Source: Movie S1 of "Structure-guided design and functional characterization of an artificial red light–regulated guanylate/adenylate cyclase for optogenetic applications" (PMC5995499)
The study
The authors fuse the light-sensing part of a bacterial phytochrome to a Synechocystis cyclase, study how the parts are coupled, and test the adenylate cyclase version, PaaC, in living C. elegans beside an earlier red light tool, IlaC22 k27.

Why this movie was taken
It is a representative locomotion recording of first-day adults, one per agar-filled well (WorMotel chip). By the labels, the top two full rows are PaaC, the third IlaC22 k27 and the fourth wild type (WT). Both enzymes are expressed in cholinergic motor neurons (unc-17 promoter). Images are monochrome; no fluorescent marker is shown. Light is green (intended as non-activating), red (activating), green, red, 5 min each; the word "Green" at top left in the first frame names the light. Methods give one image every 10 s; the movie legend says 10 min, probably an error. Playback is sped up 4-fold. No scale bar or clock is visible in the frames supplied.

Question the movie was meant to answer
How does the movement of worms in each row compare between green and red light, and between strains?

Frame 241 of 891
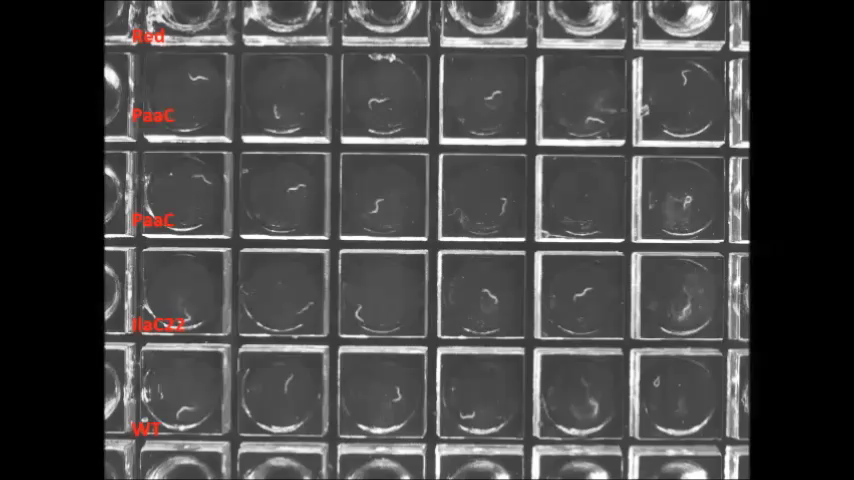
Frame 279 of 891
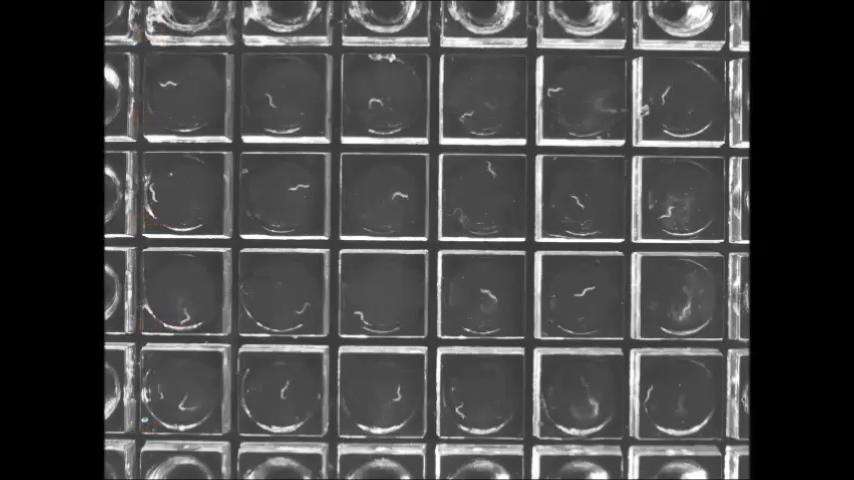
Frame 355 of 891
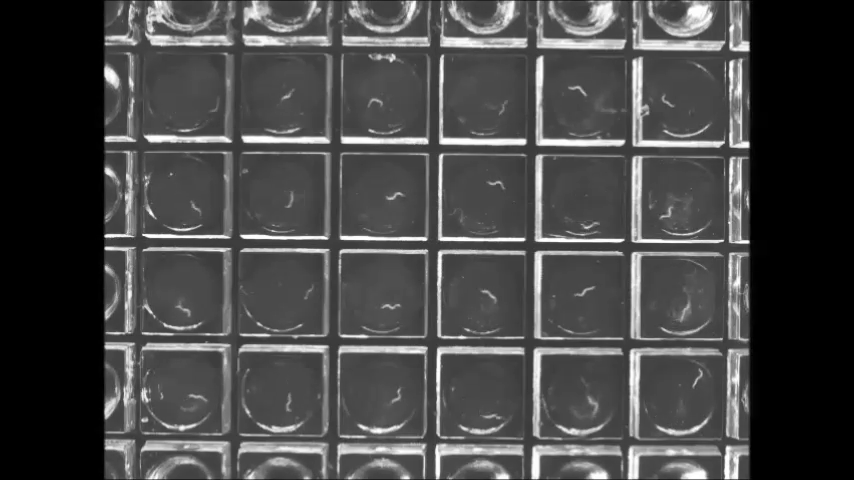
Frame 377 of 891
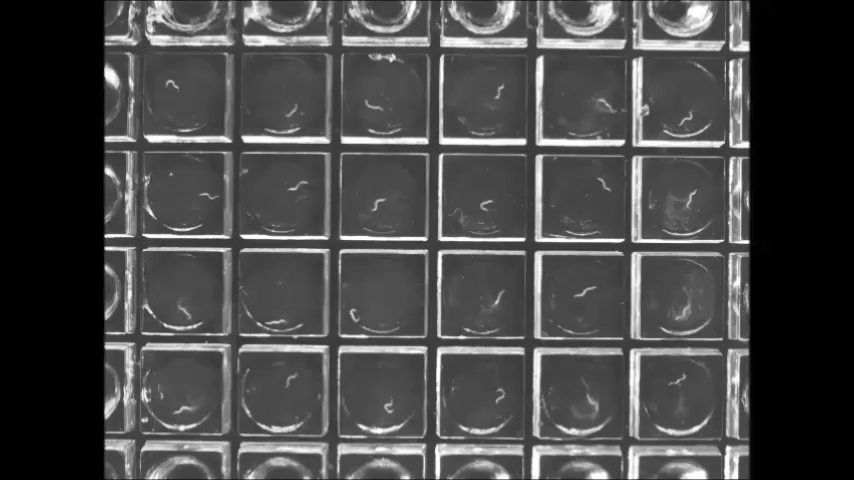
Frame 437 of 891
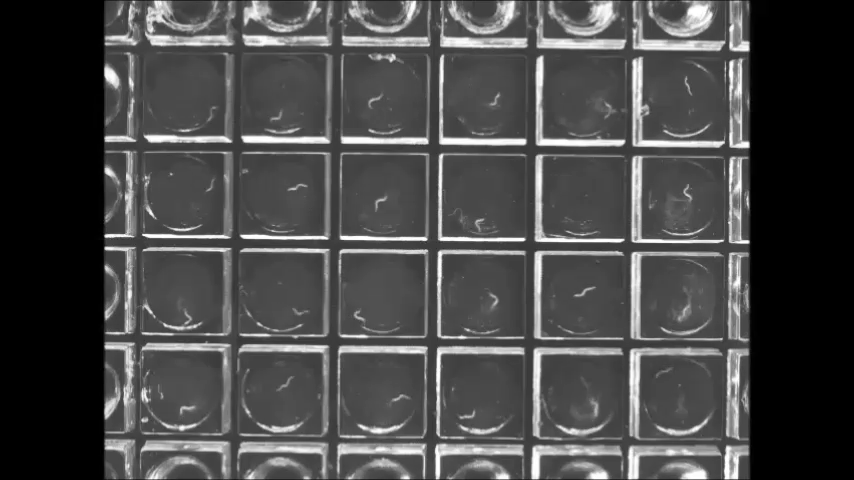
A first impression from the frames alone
The first red period is shown out of order, which hides a delay. Seen: worms in all strains have almost the same positions and bends at 437 and 228, while 377 follows from the end of green (219) far better than 228 does. The second part of red therefore appears to be shown first. In file order PaaC seems broadly active soon after red begins and then quieter; in corrected order red starts quietly and broad PaaC travel comes about two to three minutes later. A viewer or analysis using file order would misjudge onset and decay kinetics. The background does not mention this.

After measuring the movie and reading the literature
First red-light period is spliced out of order
In this worm movie the last 18 images of the first red-light period are shown before its first 11; putting them back gives PaaC worms two quiet minutes and then a busy third minute, but that delay was seen in one red period of one trial and did not repeat in the second.

No timestamps or file names exist here, so the order of images has to be read from the worms. They show that the first red-light period is out of order. A crawling worm moves a short way in ten seconds, so successive images should form a smooth path. First red holds 29 distinct images: a block of 18 (frames 227-360) and then a block of 11 (frames 361-442). Within phases worms move about 5 pixels per image, never more than 7.8 on average; in file order they leap 17.5 pixels into red and 18.6 at the junction. With the blocks exchanged these become 7.0 and 3.7. The exchange brings worms closer in 15 of 17 and 17 of 18 usable wells, in all three strains. Of the four light phases only this one fails a rotation test, and a swap planted in two other phases was recovered both times. Wall brightness, independent of worms, falls steadily through second red, and through first red only after the exchange. One jump remains: leaving first red for green is still 17.9 pixels, so images may be missing or the plate disturbed there.

How the swap arose is untested. Text sorting of unpadded file names over 99/100 is one inference.

The biological half of the claim holds as a description and fails as a conclusion. In corrected order PaaC worms stay near their green-light activity for two minutes and have a busy third minute (45, then 73, then 44), in 8 to 10 of 10 wells depending on threshold. But the correctly ordered second red shows this in only 5 of 10 wells, with no unusual peak; early and late first red do not differ significantly; the window was chosen after looking; and wild type also moves more in first red. Ten wells in one trial cannot give PaaC onset kinetics. The safe statement is negative: the quick start and decline seen in file order comes from the splice.

The paper neither mentions this nor plots a time course; Figure 6B gives averages per five-minute phase over 18 trials, and the supplement adds only the legend. Exchanging blocks changes first-red averages in this movie by 4-8%, and nothing shows the analysis used this order, so the published conclusion is not called into question. Delayed behaviour after cyclase activation is known in zebrafish, within seconds.

This is a confirmed presentation error, useful to anyone reusing the movie, with little new biology.

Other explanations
1. File order is true and worms jumped at light-on and mid-phase (<1%): worms of three strains would have to return near the poses of frame 227 by frame 437, and wall brightness would have to jump up.
2. Plate or camera knock at frame 361 (<1%): walls stay in place by eye, and a knock would not make 437 match 227.
3. Repeated footage (<1%): images 58 and 30 differ.
4. A block played backwards (<1%): 171.7-173.7 px against 153.6 px for the plain swap.
5. Compression or labels (<1%): label column excluded and segmented worms used; other phases pass.
6. For the minute-3 peak: chance coincidence of bouts, or a one-time response to first light change (together about 90%, inferred). For: WT also rises in first red (27.5 to 44.5), and no peak in second red. Against pure chance: 8-10 of 10 wells agree; WT and IlaC22 do not peak in minute 3 (2/5 and 1/5 wells), though 5 wells each is few.

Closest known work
PMC5995499 (opened, source; nearest): same recording type and phase averages. New here: the misordering of Movie S1 and the corrected order.
PMC10435232 (opened in passages): bPAC and OaPAC in zebrafish neurons evoke tail movement after 2.6 and 4.0 s, slower than BeGC1 (0.67 s). Same: delayed behaviour after cyclase activation. Differs: seconds not minutes, other animal and tools.
PMC5484621 (opened in passages): WorMotel method, pixel subtraction of temporally adjacent frames, so the measure depends on frame order. Differs: ageing study, no red light.
PMC4569695 (opened in passages): reports cyclase off-times (bPAC about 20 s); no red-light movement trace in those passages.
No correction notice was found; the original IlaC paper did not appear in searches.

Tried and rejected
Median-filter background removal gave no output, and the next call failed for lack of its file; replaced by a Gaussian version. Reversed blocks and all other rotations rejected. Early-versus-late PaaC comparison: not significant in first red, nor in second red. Minute-3 test in green 1, green 2 and second red: 4/10, 2-3/10 and 5/10 wells by pixel change. Lag curve: the A-to-green-2 jump of 17.9 px equals about 10-12 steps of normal first-red movement, so missing images, a pause or disturbance at the switch are all possible; undecided.

